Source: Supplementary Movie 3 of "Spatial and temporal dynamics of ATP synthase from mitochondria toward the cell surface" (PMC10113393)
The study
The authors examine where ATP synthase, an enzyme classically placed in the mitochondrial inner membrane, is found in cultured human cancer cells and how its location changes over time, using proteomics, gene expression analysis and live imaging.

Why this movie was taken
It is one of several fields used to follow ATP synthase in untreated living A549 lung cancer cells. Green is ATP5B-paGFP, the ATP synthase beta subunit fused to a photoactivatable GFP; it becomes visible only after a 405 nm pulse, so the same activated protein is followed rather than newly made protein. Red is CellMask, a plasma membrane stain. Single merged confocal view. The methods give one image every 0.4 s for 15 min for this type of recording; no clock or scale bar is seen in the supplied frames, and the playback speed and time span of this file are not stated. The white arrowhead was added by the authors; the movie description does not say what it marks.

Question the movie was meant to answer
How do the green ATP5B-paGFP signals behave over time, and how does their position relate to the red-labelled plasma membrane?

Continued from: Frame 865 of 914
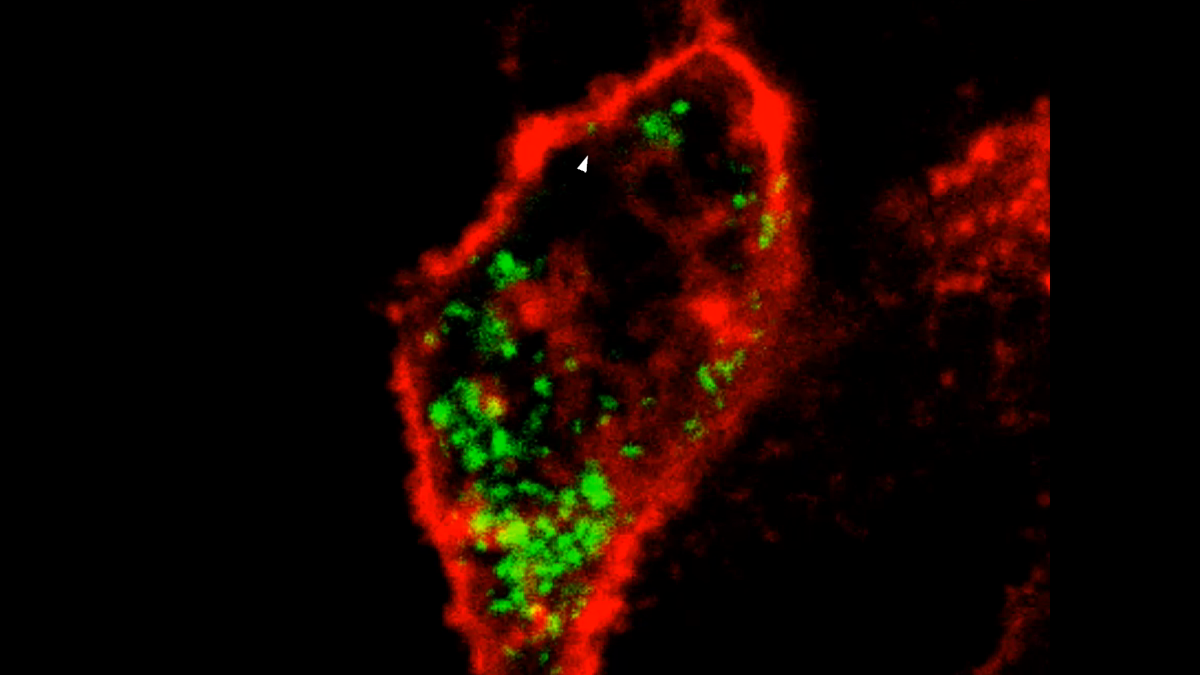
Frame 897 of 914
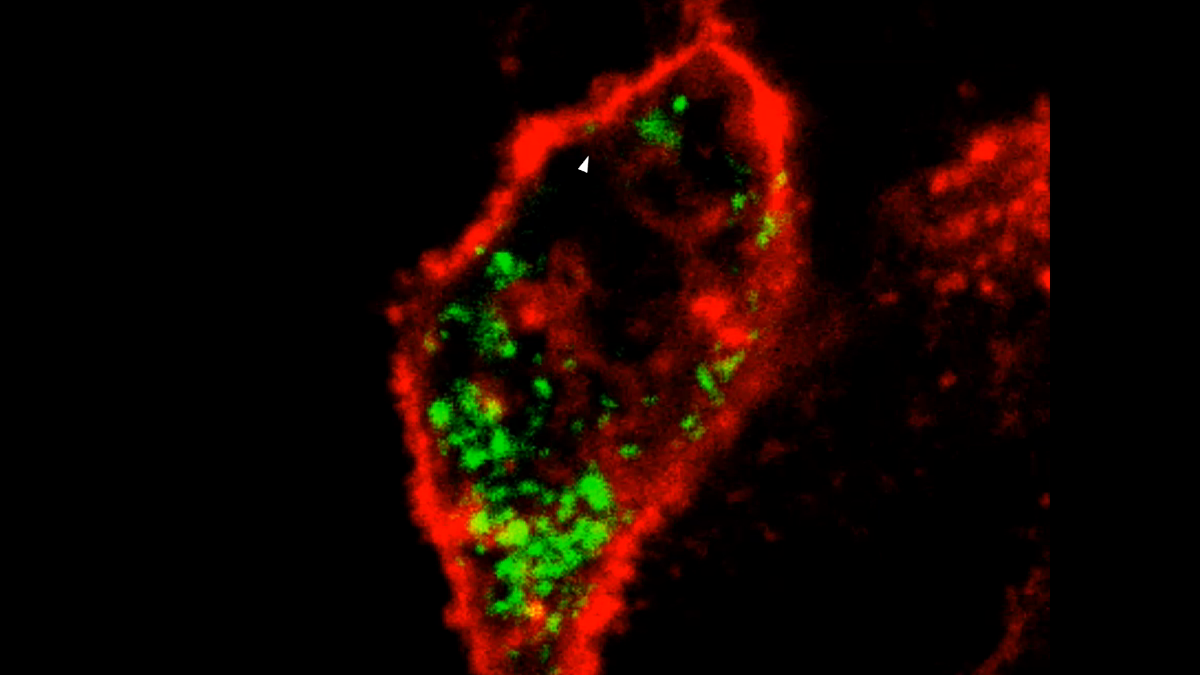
The cell brings one ATP5B punctum closer to the membrane on the flank that holds most of its activated ATP5B, though only the last image of the interval shows it. A faint punctum near the inner edge of the CellMask stain, beside a larger cluster, shifts outward by somewhat less than its own width and becomes about twice as bright and more compact. Neither the cluster nor the membrane moves with it, so drift does not explain it. A motor-driven step or cortical tug on a small mitochondrial fragment would fit, as would an organelle tilting into focus, and a single image cannot show whether the new position will last. Overlap shows close apposition, not insertion.

The arrowhead's punctum stays docked but dims slightly, moving only by jitter. On the opposite flank, the upper overlapping punctum becomes a compact dot and the lower keeps its site. Farther along, the rod and slanting strand persist, and a nearby clump sharpens in place, probably through focus. Most deeper ATP5B remains anchored, so there is no bulk transfer.

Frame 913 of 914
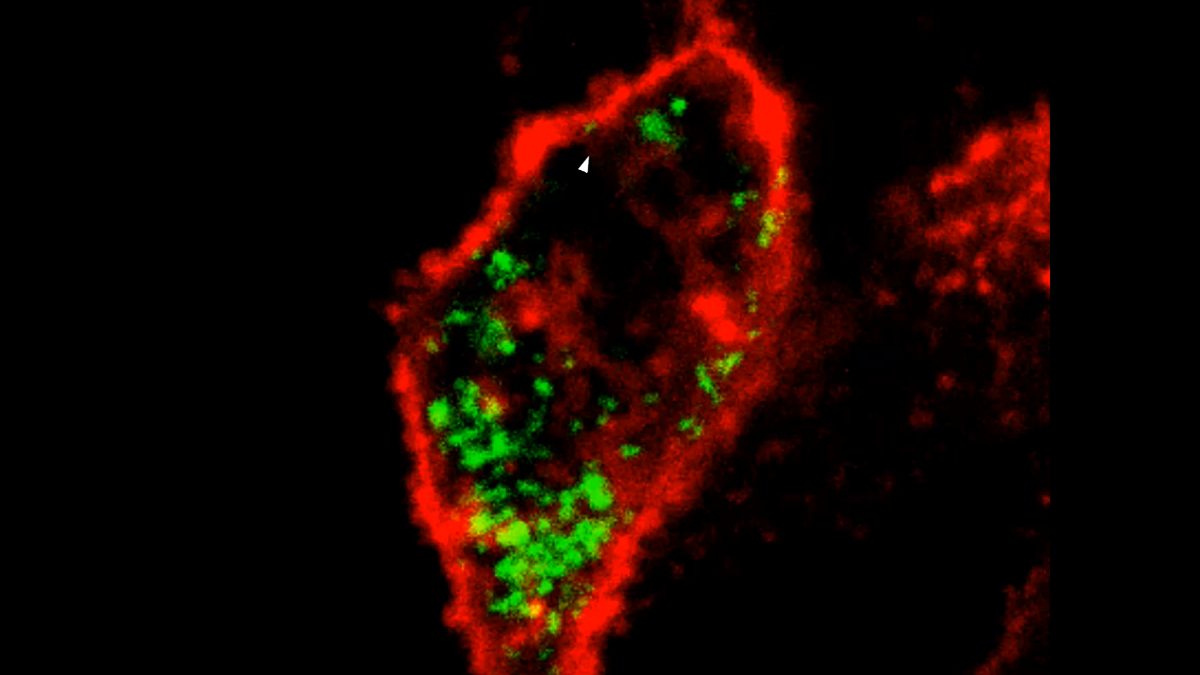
The cell ends the recording with most of its activated ATP5B still held in internal bodies, and the last approach to the membrane does not hold. That punctum fades and moves about halfway back from its outward shift, so a brief reversible contact, tilt or focus now seems likelier than stable delivery.

In the crowded flank, two neighbouring ATP5B bodies now appear as a continuous band. Only the final image shows this. Mitochondria touching, or a connecting stretch entering focus, could do this; fusion would need evidence of shared contents. The arrowhead's punctum remains docked and slightly clearer. On the opposite flank, both overlapping puncta keep their sites, the lower becoming more compact.

Over the whole movie, this cell shows slow, reversible movement of small ATP5B-carrying bodies. One travels along the cortex and then sits against the membrane, while another, near the pole, leaves the membrane and stays inside. That is compatible with mitochondria visiting the membrane, but it shows neither ATP5B insertion nor bulk accumulation there.

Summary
ATP synthase beta is imported into mitochondria, where the enzyme makes ATP. Other work finds it at the surface of cancer cells (PMC4260757) and suggests mitochondria could carry it outward along the cytoskeleton. Photoactivation marks existing protein, so these changes need no new synthesis. Times are frame numbers: the file's time span is not stated, and it holds only 55 distinct images, each repeated for 16 to 18 frames. If it spans 15 min, images are about 16 s apart.

This A549 cell kept most activated ATP5B in bodies, probably mitochondria, that reshaped but hardly travelled. Near one pole, a small punctum began just beneath the CellMask-stained membrane (frame 1), moved toward it (frames 65–113), and travelled along the cortex about three times its own width away from a larger body (to about frame 301). It moved into the stain's inner fringe by about frame 385, paused until about 635, crept partly back by 717, and was still there at 913. A second punctum at the pole did the reverse: it sat against the membrane until about frame 251, moved inward by about 401 and stayed inside. On the opposite flank, ATP5B overlapped the stain from the start, joining into a strand (frames 469–501) that had broken up by 519. Directed, reversible movement suits motor transport with cortical tethering, but images this sparse cannot separate steps from smooth creeping, and cortical flow remains possible.

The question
Partly. Most ATP5B-paGFP stays inside the cell in nearly stationary bodies. One small punctum approaches the membrane, moves along the cortex, pauses and partly reverses: a gap separates them in frame 1, they adjoin by 113–145, and they overlap at the inner fringe in 465, 601 and 913. Another leaves the membrane between frames 251 and 401. Other puncta overlap CellMask from frame 1 onward, so their arrival was not seen. The stain itself brightens and saturates over more pixels, so some late gain in overlap need not mean ATP5B moved.

The movie therefore supports local, two-way movement of existing ATP5B at the membrane's edge. It does not show insertion, surface exposure, bulk accumulation or a mitochondrial carrier, because confocal overlap cannot separate these from close apposition and no mitochondrial marker is present.

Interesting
1. Internal CellMask rises about fourfold in a central part of the cell, against about 1.4-fold along one stretch of membrane, and outlines rounded dark spaces (frames 1, 465, 913). Some deep ATP5B bodies overlap it more. Endocytosed membrane may be contacting mitochondria, or ATP5B may enter endosomes or lysosomes. Confidence is high for the increase and low for contact, since more stain alone gives more overlap. Test with endosomal, lysosomal and mitochondrial markers, endocytosis block and super-resolution.

2. The pole punctum can be followed through the images as it leaves the membrane, moves inward by nearly two of its own widths and later becomes brighter and more compact. Membrane contact by an ATP5B-carrying body may therefore be reversible. Confidence is fairly high for the inward move and low for its cause; the brightening may be focus. Test by activating single puncta and tracking them in three dimensions.

3. Small puncta move while larger bodies mostly stay. Small mitochondria or mitochondria-derived vesicles may be the mobile carriers. In a companion recording with mitochondria also followed, nearly all ATP5B signal overlaps what appears to be the mitochondrial label, which favours a mitochondrial identity without proving it here. Confidence is moderate for the contrast and low for identity. Test with matrix and outer-membrane markers, microtubule or actin disruption, and DRP1 inhibition.

